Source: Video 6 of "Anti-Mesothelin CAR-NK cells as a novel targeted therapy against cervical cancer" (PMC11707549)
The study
The authors equip NK-92 cells and primary human NK cells with a chimeric antigen receptor (CAR) against the surface protein Mesothelin and test them on human cervical cancer cells in 2D and 3D culture.

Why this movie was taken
It appears to belong to the mixed-spheroid test of antigen specificity. SiHa cells expressing mCherry and Mesothelin (red) were mixed 1:1 with Mesothelin-knockout SiHa cells expressing BFP (blue), formed into a spheroid in a round-bottom well, then co-cultured at a 5:1 effector-to-target ratio. Conditions in the paper are anti-Mesothelin CAR-NK-92, a control lacking the binding and hinge domains (ΔCAR-NK-92), and unmodified NK-92 cells. The condition is not labelled here; CAR-NK-92 is likely but unconfirmed. Single panel, automated live-cell fluorescence imaging; only red and blue appear in the frames supplied. The printed clock (hours:minutes) runs from 00:00 to 72:00; the paper states 4 h intervals. Scale bar 100 µm.

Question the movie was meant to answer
How do the red and blue cell populations of a mixed spheroid each behave over time in co-culture?

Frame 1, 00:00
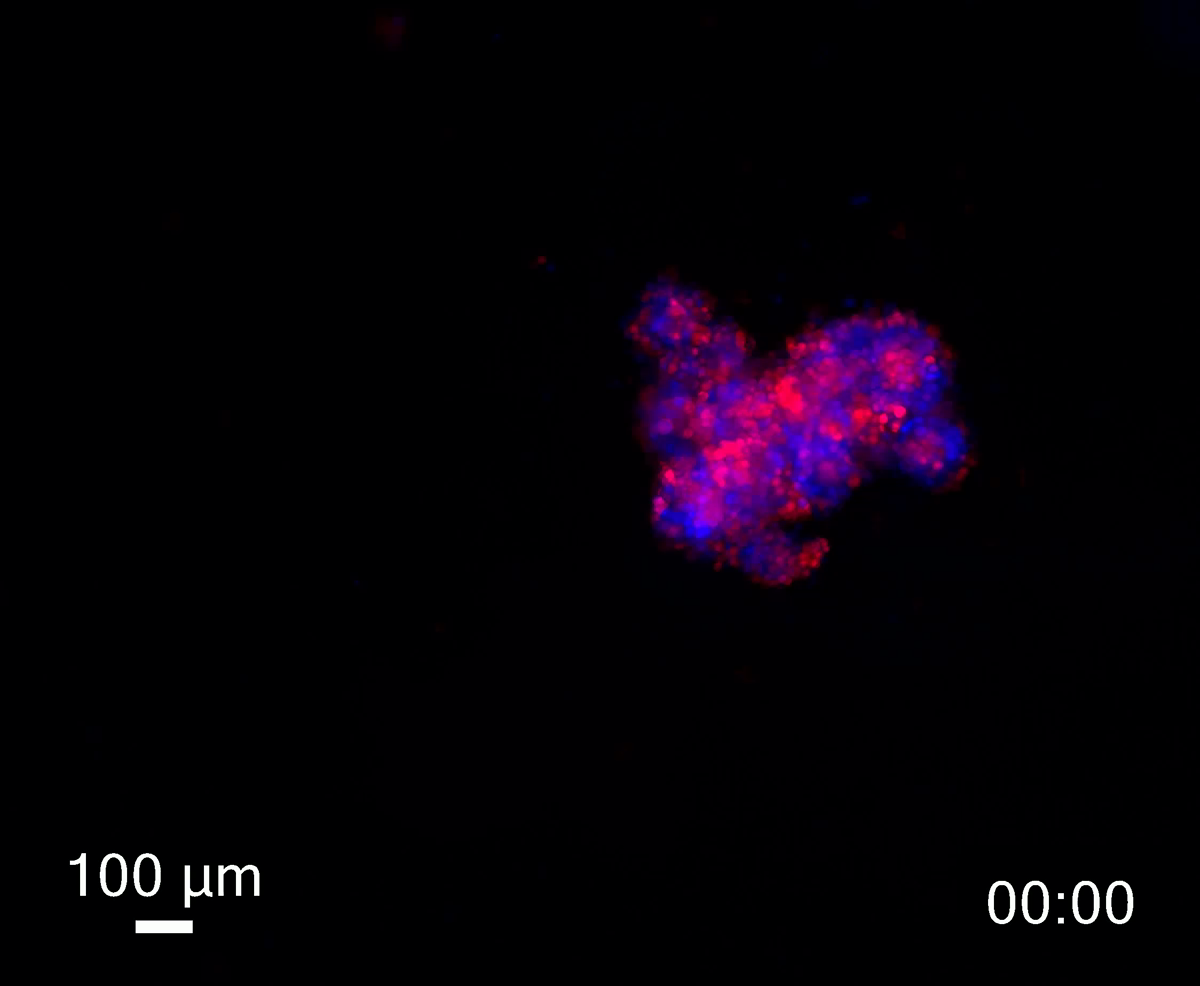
Two versions of the same human cervical cancer line share one aggregate here, and the experiment asks whether NK cells can tell them apart. The mCherry cells display Mesothelin; the BFP cells are Mesothelin knockouts, an internal control with the same neighbours and medium. NK cells kill by forming a synapse with a target and releasing perforin and granzymes. Native activating and inhibitory receptors normally set that decision, while a CAR adds a trigger upon binding Mesothelin. If these are CAR-NK-92 cells, as is likely but unconfirmed, the mCherry population should be lost first; bystander or native NK killing would also deplete BFP cells. The NK cells give no visible signal, so their position and contacts must be inferred.

At the start both populations are abundant and intermingled, with small patches dominated by each, so effectors could meet either kind at the surface. The cells cohere in a lobed mass roughly 600 µm across rather than a smooth sphere, suggesting that smaller clumps have joined without fully compacting. Many mCherry cells look rounded at the rim, but that alone does not indicate death. Very few labelled cells lie free, and both reporters remain strong, so there is no clear sign of widespread killing yet. Overlapping signal probably reflects cells stacked in depth.

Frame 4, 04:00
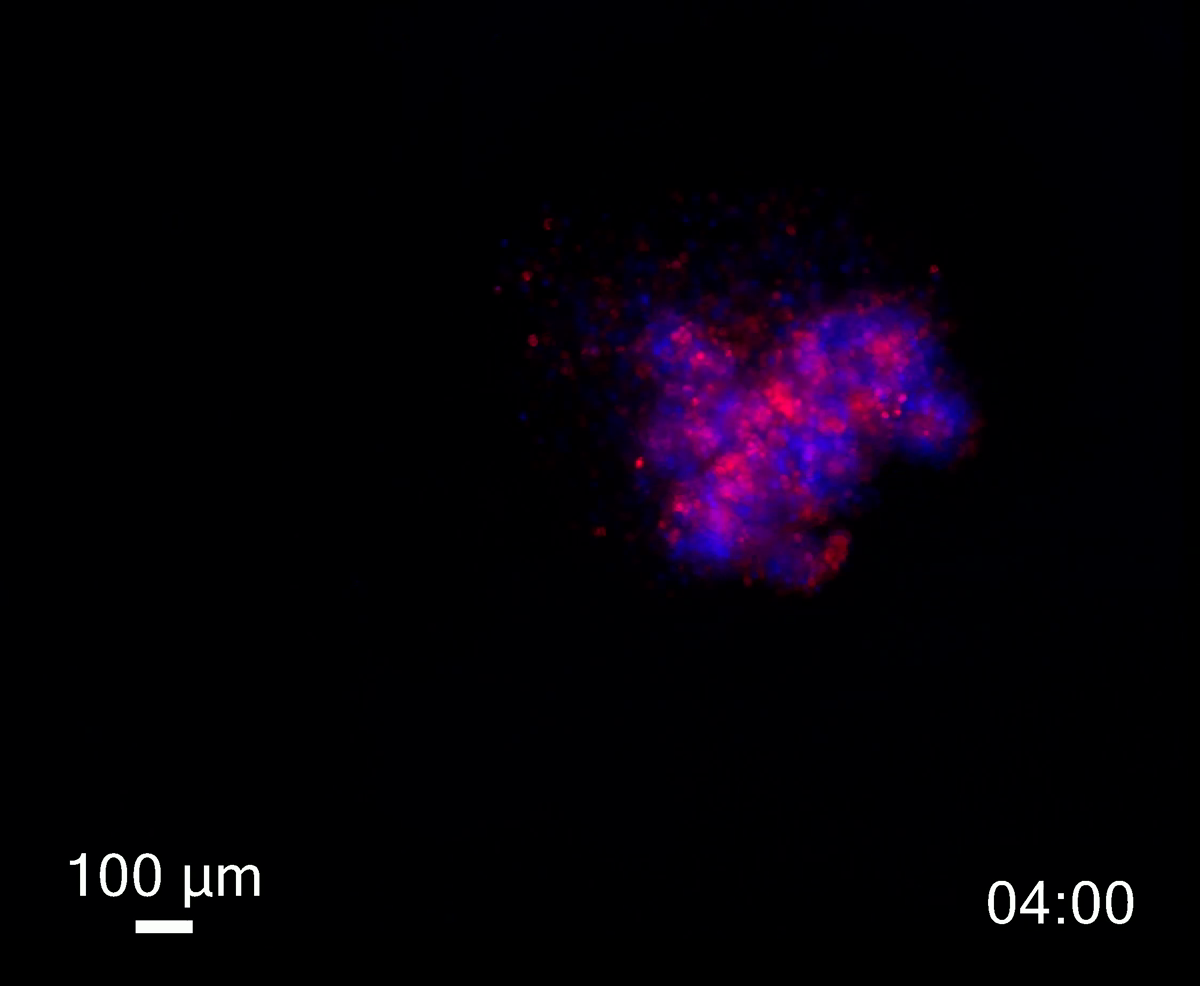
The aggregate is now shedding material from its surface while its core stays intact. Cell-sized and smaller fluorescent pieces form a loose halo beside the upper and left lobes, where almost none lay free at the start. They carry either mCherry or BFP, so this first loss is not confined to Mesothelin-bearing cells. NK cells can kill within a few hours of contact, so some pieces are probably dying cells or apoptotic fragments. Weakly attached cells may also have been dislodged, perhaps by effector addition or by NK cells pushing between them, and the one-sided halo leaves that open.

The upper-left lobe has lost much of its rim of rounded mCherry cells and sits closer to the main mass, consistent with erosion, settling or compaction. Several bright mCherry cells in the cleft beside the right lobe are gone or dimmer, but large interior patches of both populations persist. Softer focus makes small intensity differences unreliable, so antigen-selective killing is not yet evident.

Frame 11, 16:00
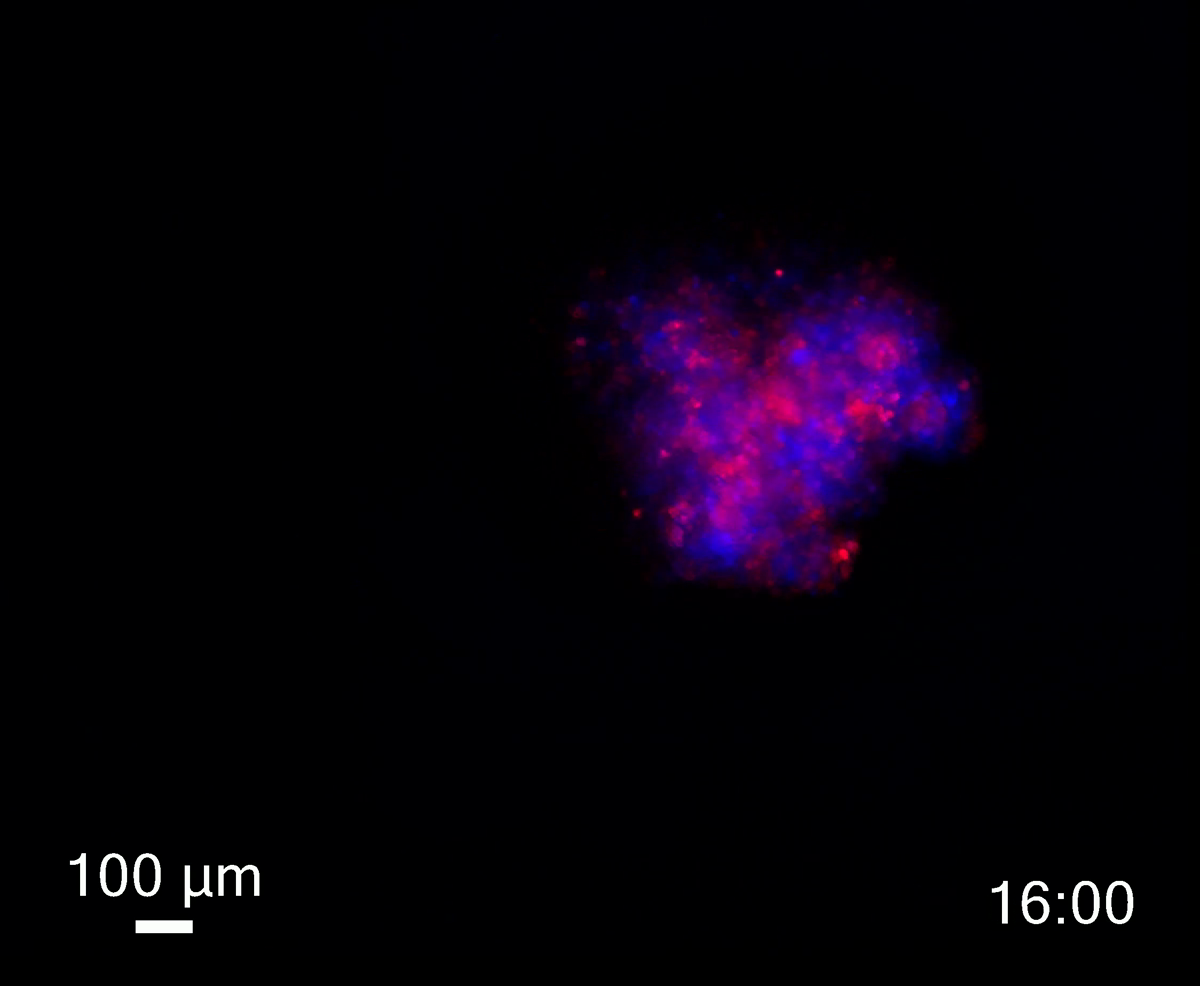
The aggregate is gathering its loose cells back rather than continuing to shed. Over these 12 hours the halo of mCherry and BFP pieces draws steadily inward, and by 16:00 most lie against the upper and left lobes, making that side fuller and its edge less distinct. Settling down the curved well would bring them together, and tumour-cell adhesion could hold them. Unlabelled NK cells may also help, since NK-92 cells naturally clump and could carry targets with them. This favours a one-time dislodgement over progressive erosion as the main source of the halo at 04:00, though some pieces may still be dead.

Both populations keep their large interior patches, so antigen-selective loss is still not evident. The mCherry cells at the tip of the lower lobe change between 12:00 and 16:00 from a fairly even patch into a few bright, compact bodies. That could be rounding of cells under attack, but refocusing could do the same.

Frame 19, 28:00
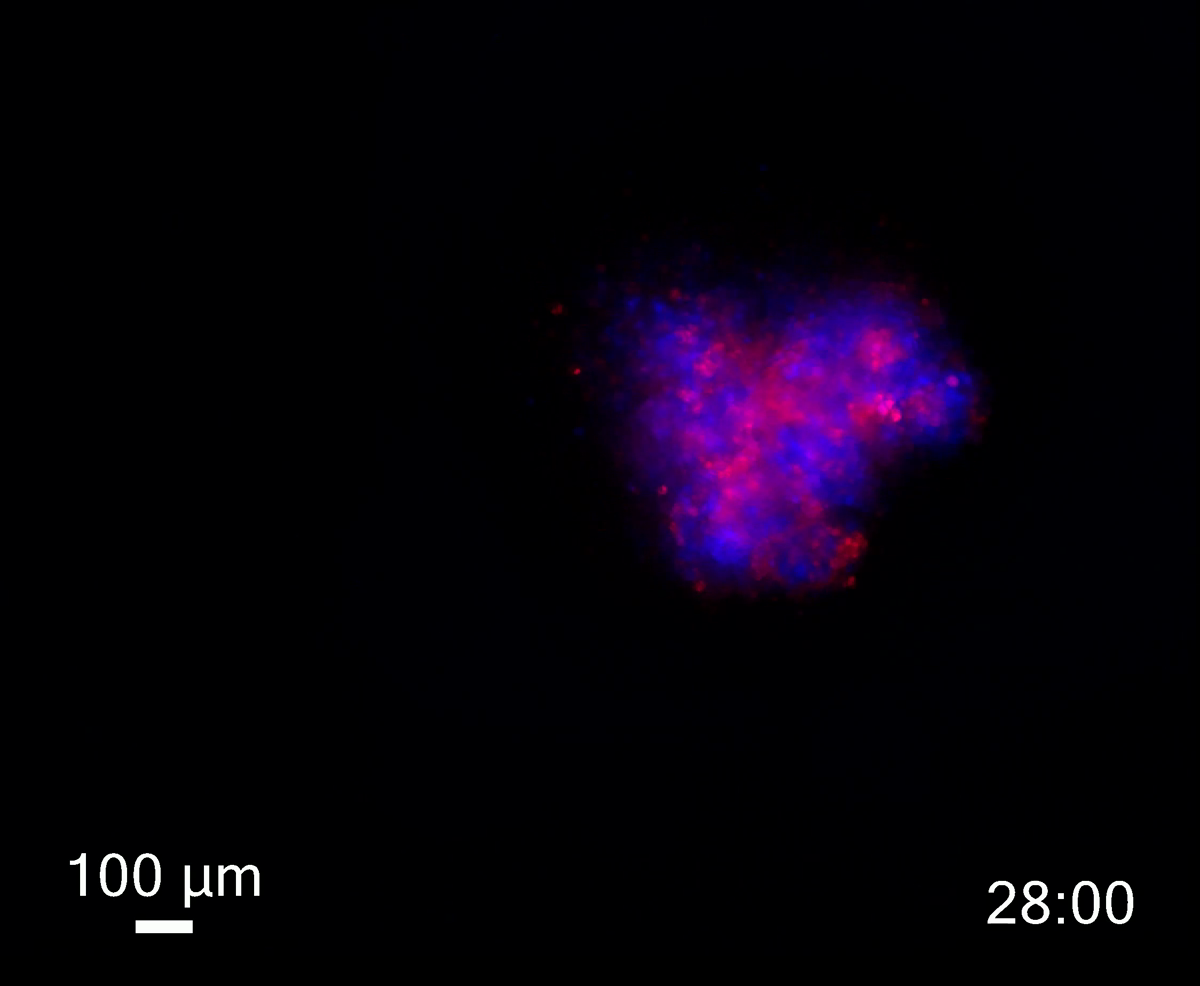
Both tumour populations are holding or gaining ground, but unequally: total BFP signal rises about 14% from 16:00 to 28:00 and mCherry only about 5%. The knockouts are probably growing faster, or Mesothelin-bearing cells are being lost almost as fast as they divide; neither division nor death is reported directly. The aggregate's footprint barely changes, and large interior patches of both stay in place. The right lobe fits more smoothly against the main mass, so tumour-cell adhesion is probably still remodelling the surface.

The central mCherry patch does not fade. It becomes slightly brighter overall while its brightest individual cells blend into a smoother glow, which fits softer focus or thickening tissue better than cell loss. The mCherry cluster beside the right lobe brightens into several compact bodies. The clearest local loss is at the lower lobe's tip, where bright mCherry bodies persist to 24:00 and give way to smaller, dimmer ones by 28:00; dying cells that leak or break up could do this, but so could movement out of focus. A few mCherry bodies lie loose on the left, so gathering has stalled. If NK cells are killing, tight packing may be confining them to the surface: in other SiHa and CaSki cervical carcinoma spheroids, NK cells took much longer to destroy the tissue than to kill a monolayer [PMC4422268].

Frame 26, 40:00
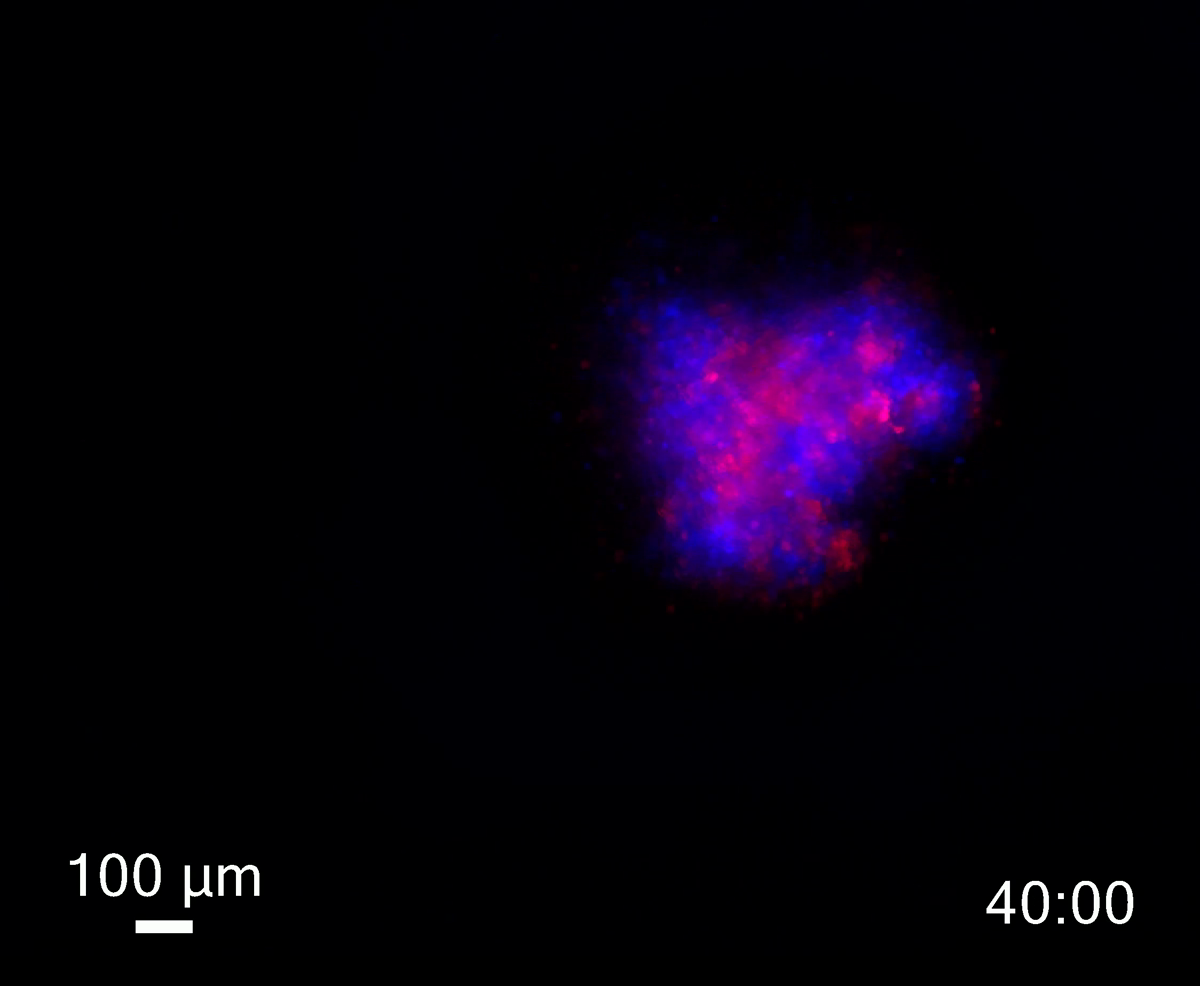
Mesothelin-bearing cells stop gaining while the knockouts keep expanding. From 28:00 to 40:00 total mCherry signal stays level, within about 2%, while BFP rises about 15% inside an almost unchanged footprint. The companion mixed spheroid (Video 5, also unlabelled) gains about 12% in mCherry and 14% in BFP over the same hours, so here the mCherry population appears specifically held back. Killing that roughly cancels growth would do this, as would slower division; the movie reports neither. If these are CAR-NK-92 cells, they are not clearing their target quickly, perhaps because they penetrate packed tissue poorly. Stable mCherry can linger in dying cells until their membranes fail, so signal alone does not prove viability.

The central mCherry region and the bright cluster beside the right lobe persist and even brighten slightly, so the loss is local. It is clearest in the upper-left lobe, where mCherry cells fade gradually through 40:00 and BFP cells increasingly dominate. Selective killing could produce this, but so could rearrangement or changing focus. At the right lobe's outer edge, mCherry bodies appear by 36:00, probably displaced or extruded cells. Small pieces with either reporter now lie around more of the rim, consistent with low-level shedding from both populations.

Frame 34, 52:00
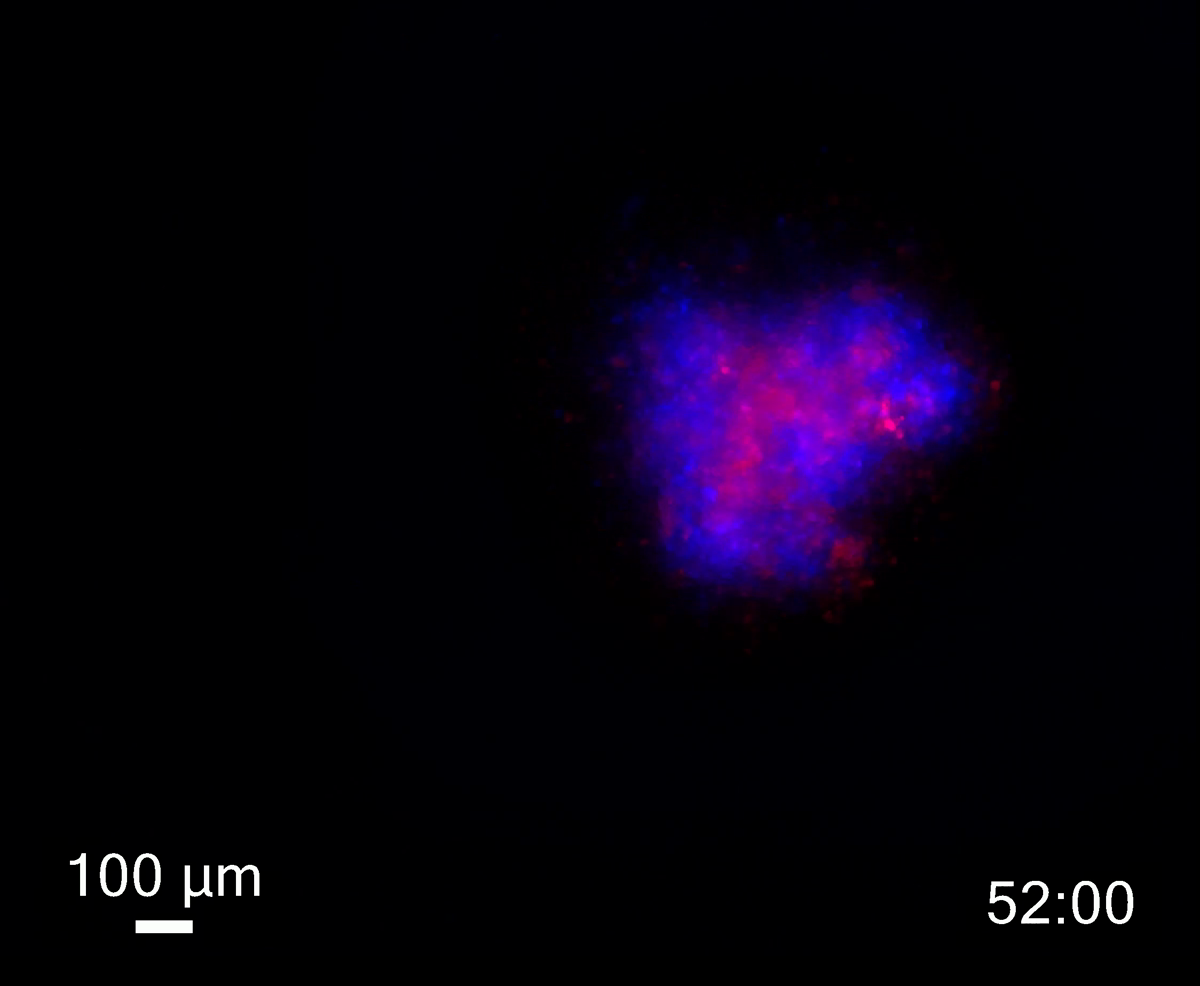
The mCherry, Mesothelin-bearing population now passes from standstill to net loss while its BFP knockout neighbours keep increasing. Total mCherry signal falls about 5% from 40:00 to 52:00 as BFP rises about 9%. The central mCherry region is slightly dimmer and less grainy by 52:00, and distinct mCherry cells in the upper-left and lower lobes become sparse. The loss is gradual, as expected if effectors kill targets one at a time and reporter leaks from failing cells. Softer focus blurs detail in both populations but should not lower one total while the other climbs, so antigen-directed killing is more plausible than before, though the unlabelled condition leaves it unproven.

At the lower lobe's tip, the mCherry cluster keeps changing, with one bright body at 44:00 and a dimmer group trailing small pieces by 52:00, which fits cells breaking up or detaching. Loose pieces around that tip are mostly mCherry, whereas BFP pieces lie mainly above the mass. The bright cluster beside the right lobe narrows into a few small spots yet survives, so any clearance is incomplete. The aggregate does not shrink: its footprint widens by about 7%, probably because the knockouts are growing or spreading at its margin.

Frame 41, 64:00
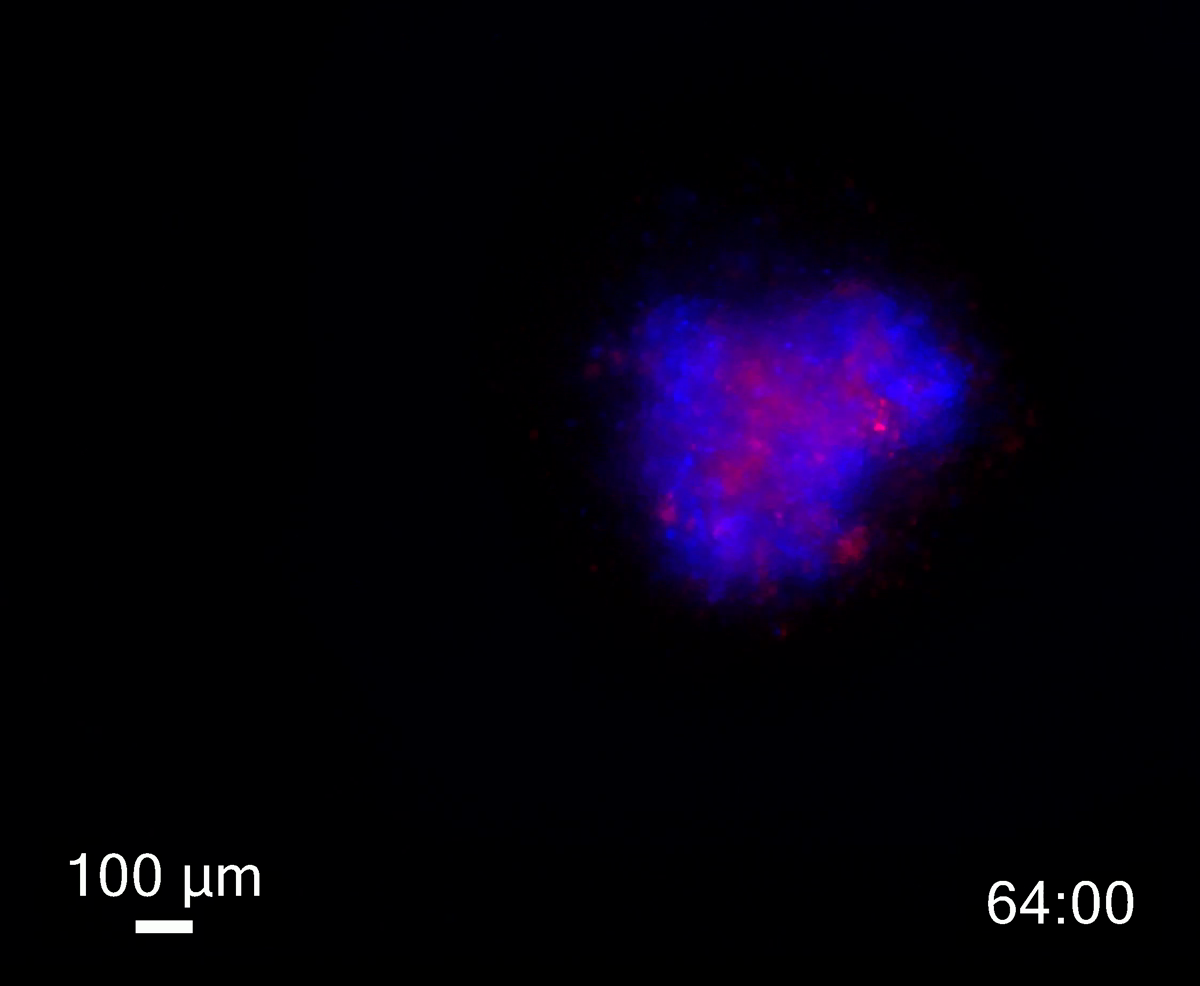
Net loss of Mesothelin-bearing cells accelerates: total mCherry signal falls about 20% from 52:00 to 64:00, roughly four times the drop of the previous 12 hours, while BFP rises about 8%. The central mCherry region dims at each step, and BFP cells form an almost continuous cover over the right lobe and much of the lower one. Rising BFP argues against defocus as the main cause. Bleaching or knockout overgrowth alone is also unlikely, because in the companion mixed spheroid (Video 5, also unlabelled) mCherry rises about 11% over the same hours beside equally expanding BFP cells. Slow antigen-directed killing fits best, although death itself is not reported.

The bright mCherry group beside the right lobe survives to 60:00, then shrinks to a few spots by 64:00, probably through cell death or movement out of focus. Small mCherry bodies scatter farther beyond the right lobe and collect along the left rim, suggesting that Mesothelin-bearing cells or their remains are being shed. Some dim BFP pieces also lie outside, so loss is not exclusive. Substantial mCherry signal remains in the core, so depletion is only partial. The footprint widens by another 7% or so, as expected if knockouts more than replace what is lost.

